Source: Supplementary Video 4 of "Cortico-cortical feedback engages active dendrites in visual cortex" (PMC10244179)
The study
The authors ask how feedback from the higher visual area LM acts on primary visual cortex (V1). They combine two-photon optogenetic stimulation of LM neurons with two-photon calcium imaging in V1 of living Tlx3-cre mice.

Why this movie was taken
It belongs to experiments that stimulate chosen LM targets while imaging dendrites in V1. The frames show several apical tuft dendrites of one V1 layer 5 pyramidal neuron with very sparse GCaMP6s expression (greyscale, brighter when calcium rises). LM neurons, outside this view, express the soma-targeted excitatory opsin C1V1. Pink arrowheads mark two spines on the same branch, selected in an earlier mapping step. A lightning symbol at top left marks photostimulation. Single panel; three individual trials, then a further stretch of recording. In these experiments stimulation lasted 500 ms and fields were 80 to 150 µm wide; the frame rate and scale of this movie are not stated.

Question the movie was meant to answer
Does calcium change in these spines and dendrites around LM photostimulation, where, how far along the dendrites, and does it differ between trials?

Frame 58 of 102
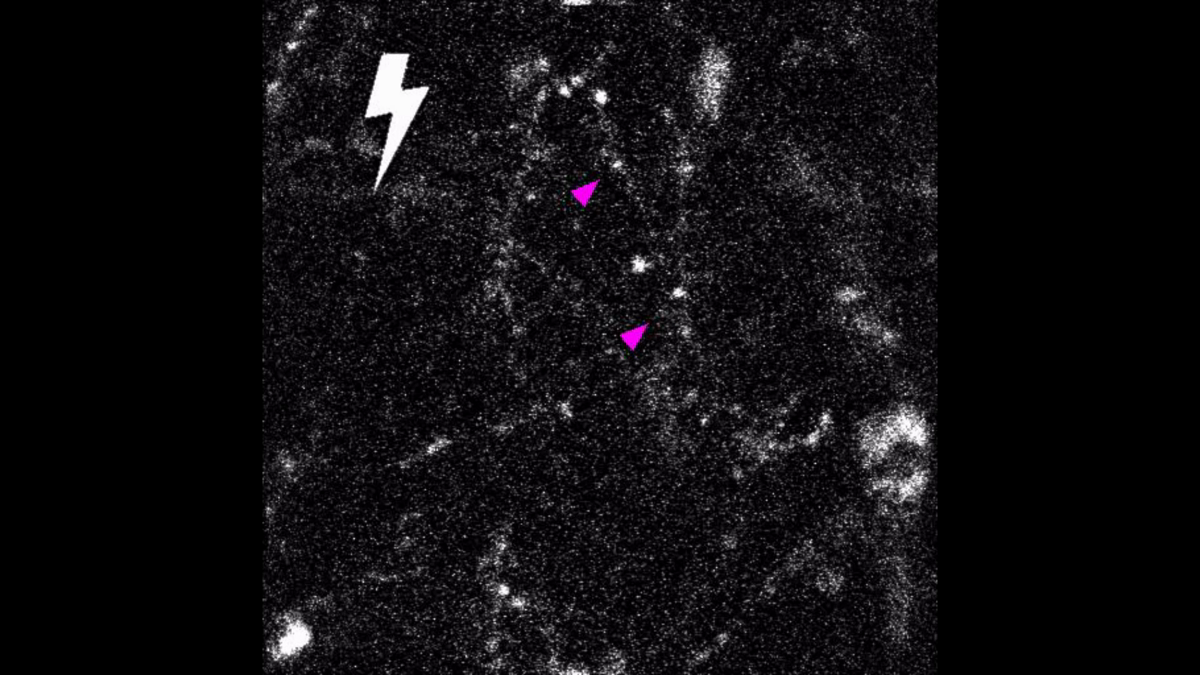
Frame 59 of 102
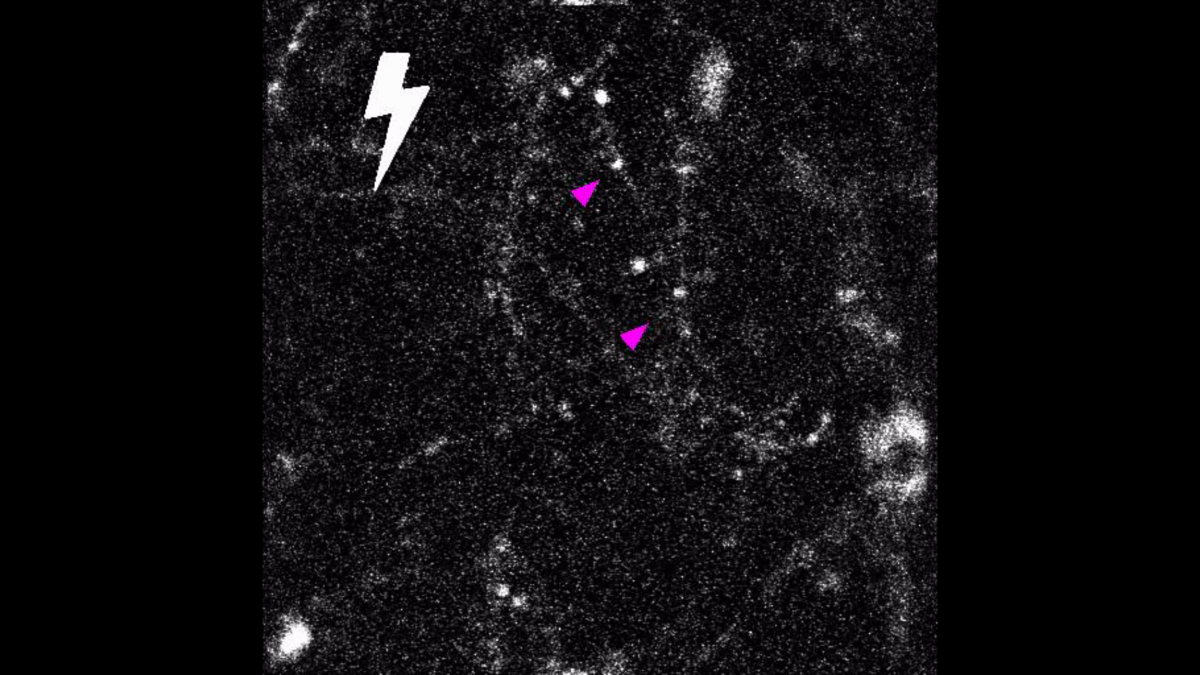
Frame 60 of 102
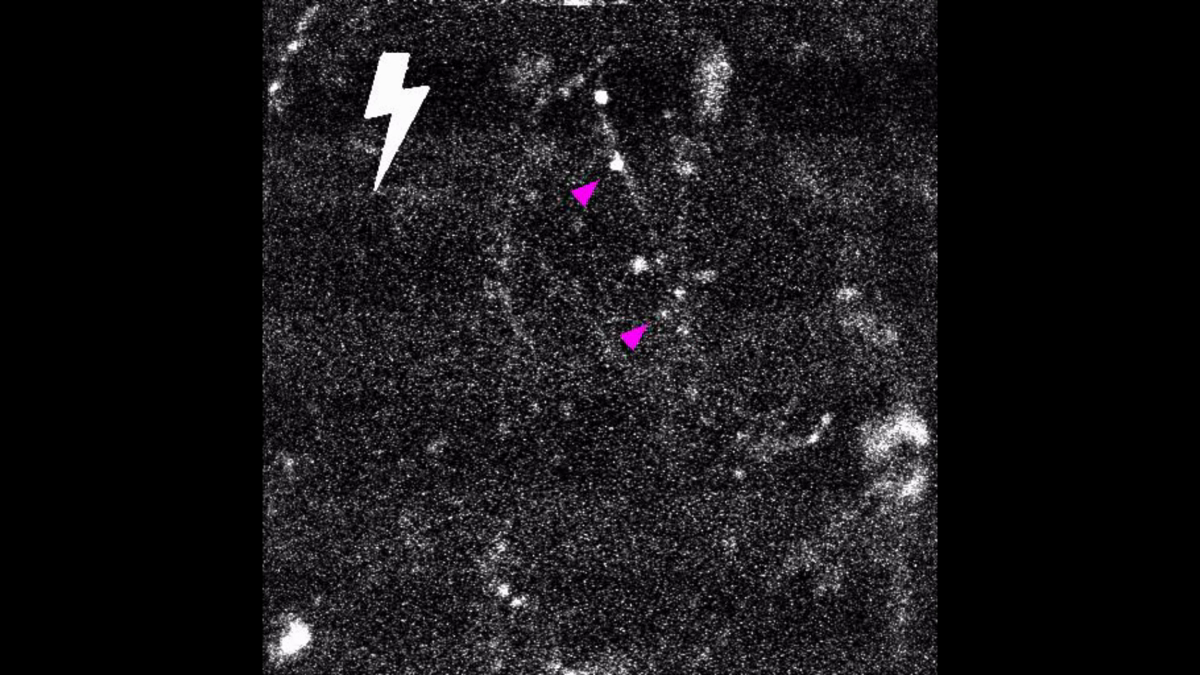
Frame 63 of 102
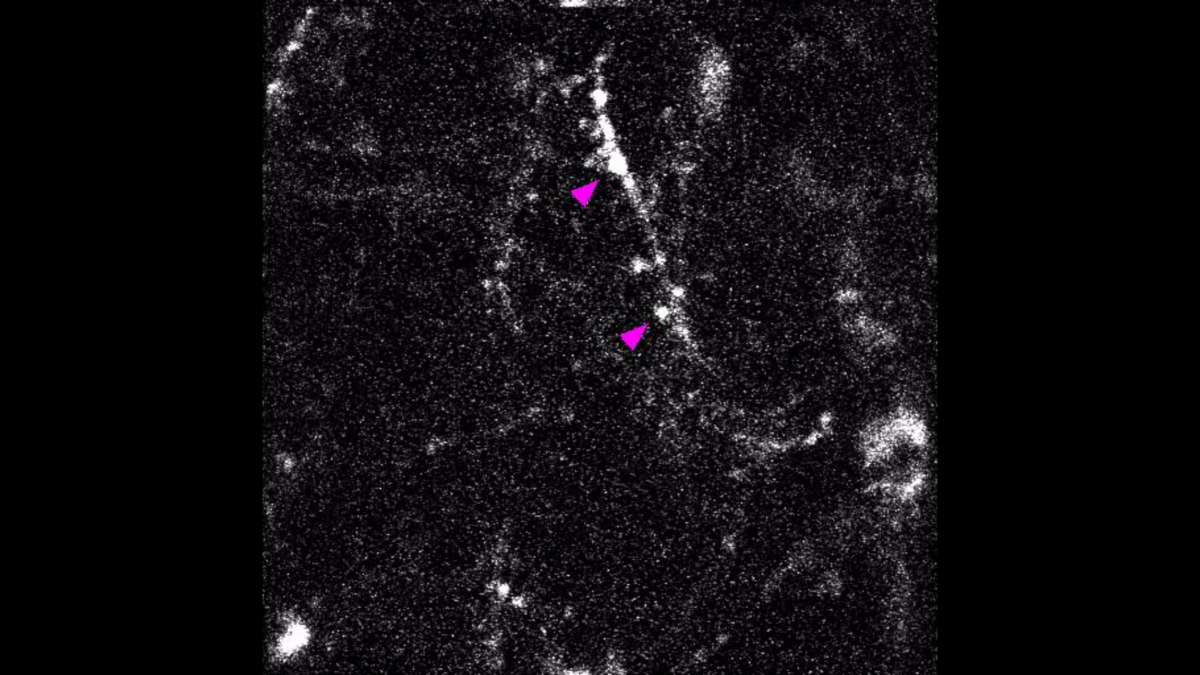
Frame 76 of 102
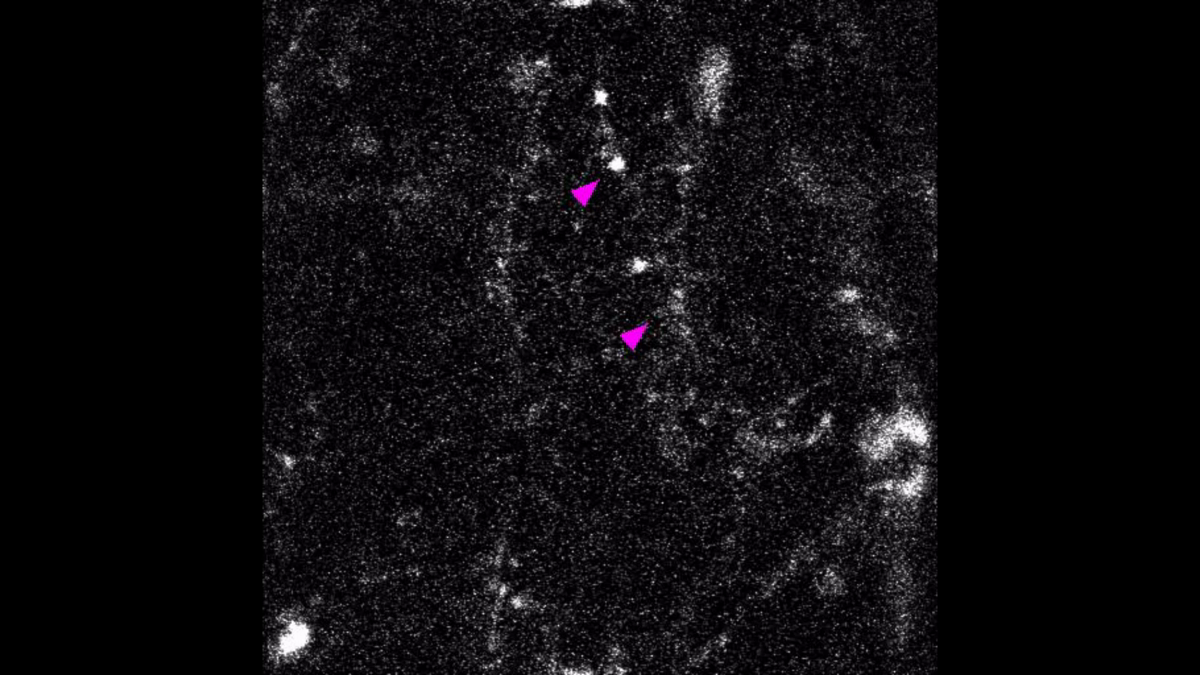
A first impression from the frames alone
Same LM stimulation is spine-confined twice, then recruits a whole branch segment that stops near the branch junction. Seen: in trials one and two the two marked spines brighten without the shaft between them filling. In trial three the shaft and several unmarked spines fill by frames 61-63. The signal weakens around the junction just past the lower spine, and the neighbouring branch meeting there does not rise. Tuft event frames 79-80 show that this neighbour can light up and is in view. Known: calcium diffuses slowly in dendrites, and dendritic spikes can fail at branch points where the parent and sister branches load the current. Inference: LM-timed input crossed a local regenerative threshold once, and the event was contained at the branch point. Diffusion or simple summation of spine inputs explains this less well.

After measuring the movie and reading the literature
Feedback lights two spines, once the surrounding branch
In one neuron, stimulating a higher visual area lit up two synaptic spines in two trials and, in a third, about 60 micrometres of their branch; the paper reports this, and whether the signal stops at a branch point cannot be decided from the movie.

What cannot be tested here comes first. The movie has three trials of one neuron, no sham trials, no voltage and no receptor block. It cannot show that a threshold was crossed, or that LM input caused this one event. The one decisive test that could be run, an abrupt stop against a smooth decay, came out undecided.

What is seen is solid. In 2 of 3 trials both marked spines brighten and the dendrite between them does not: +3.5 and +1.1 grey levels, quiet sd 2.5. In 1 of 3 trials that stretch rises by +69, the shaft beyond the upper spine by +120, and unmarked spines join at frames 60-62. Other branches of the same cell stay at baseline outside the overlap, though the later global event lights them. Stimulation light, drift and clipping do not explain this.

The stop near the junction is not settled. The signal continues past the point where two branches meet, which is probably an overlap in projection, and is gone about 15 nominal micrometres further on. Compared with clipped frames of the global event, the signal fades well before the meeting point. Compared with less clipped frames, it keeps more of its size and falls late, close to where the limb joins a horizontal piece. Both kinds of curve fit poorly. A silent neighbour shows that the event was branch-specific, not that a branch point blocked it.

A local, voltage-dependent dendritic event remains the best account, because diffusion is too slow and too short. Against a sharp threshold, the unclipped lower spine was itself brighter and longer-lasting in trial 3, and Fig. 4j shows three unequal responses rather than two classes. Stronger input with summation, or a coincident spontaneous event, remain possible.

In the paper's other LM movie the spine responds in 10 of 10 stimulations and the shaft in 0 of 10. Video 1 shows a local event under visual stimulation, and Video 2 shows the whole branch lit.

The source paper reports the finding. The Video 4 caption states two spine trials then an extended branch-specific activation; Fig. 4i,j shows this field and its traces; the text gives 4 of 26 neurons. Branch compartments and the rarity of branch-specific tuft events are known from earlier work. The event is real but already reported, and the added claim about a branch point is untested.

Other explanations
1. Stronger presynaptic drive or more co-active synapses in trial 3, near-linear summation, no threshold: about 22%. For: lower spine 175-181 for four frames against peaks of 144 and 110; Fig. 4j lower shows three unequal responses rather than two clear classes. Against: bright spines in T1 with no measurable shaft signal.
2. Spontaneous local event coinciding with the stimulus: about 10%. For: 1 of 3, no sham; Fig. 3c shows local events also occur, rarely, without visual stimulation. Against: onset during the stimulus; no comparable event in frames 1-57.
3. Diffusion from marked spines: under 3%. About 60 um and separate spines within 2-3 frames; slow calcium diffusion is established knowledge.
4. Artefact: under 2%. Stimulation light lifts the whole field for two to three frames, was subtracted, and the signal outlasts it by about 10 frames; neighbours are flat; drift is 2-4 px. Clipping affects the spines and the profile shape, not the shaft between the spines.

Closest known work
PMC10244179 (opened, source) is the nearest: same cell, same event, same spine-only against branch-specific reading. Left as new: only an undecided profile through the meeting point.
PMC6821494 (opened): behaviour-related dendritic calcium compartmentalised by branches and clustered over about 10 um, with correlations lower across a branch point, except for L5 tuft spines. No identified input was stimulated.
PMC6974354 (opened): branch-specific events under 3% of transients in V1 layer 5 tufts. No LM stimulation.
PMC13612898 (opened): most tuft spikes it detected were likely multi-branch.
PMC8979587 (abstract only): branch-dependent bAP calcium influx in layer 2/3.

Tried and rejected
My first reading, that the profile is clearly a graded decay, is withdrawn: it rested on clipped global frames 86-90; less clipped frames give a flatter profile that then drops. Neither smooth decay nor an abrupt stop is established. The apparent neighbour rise at (680,318) is overlap with the lit branch. Light, drift and clipping were checked. Timing between trials may be cut: stimulus starts are 15 then 30 frames apart while Fig. 4j shows a long then a short gap; not proved.

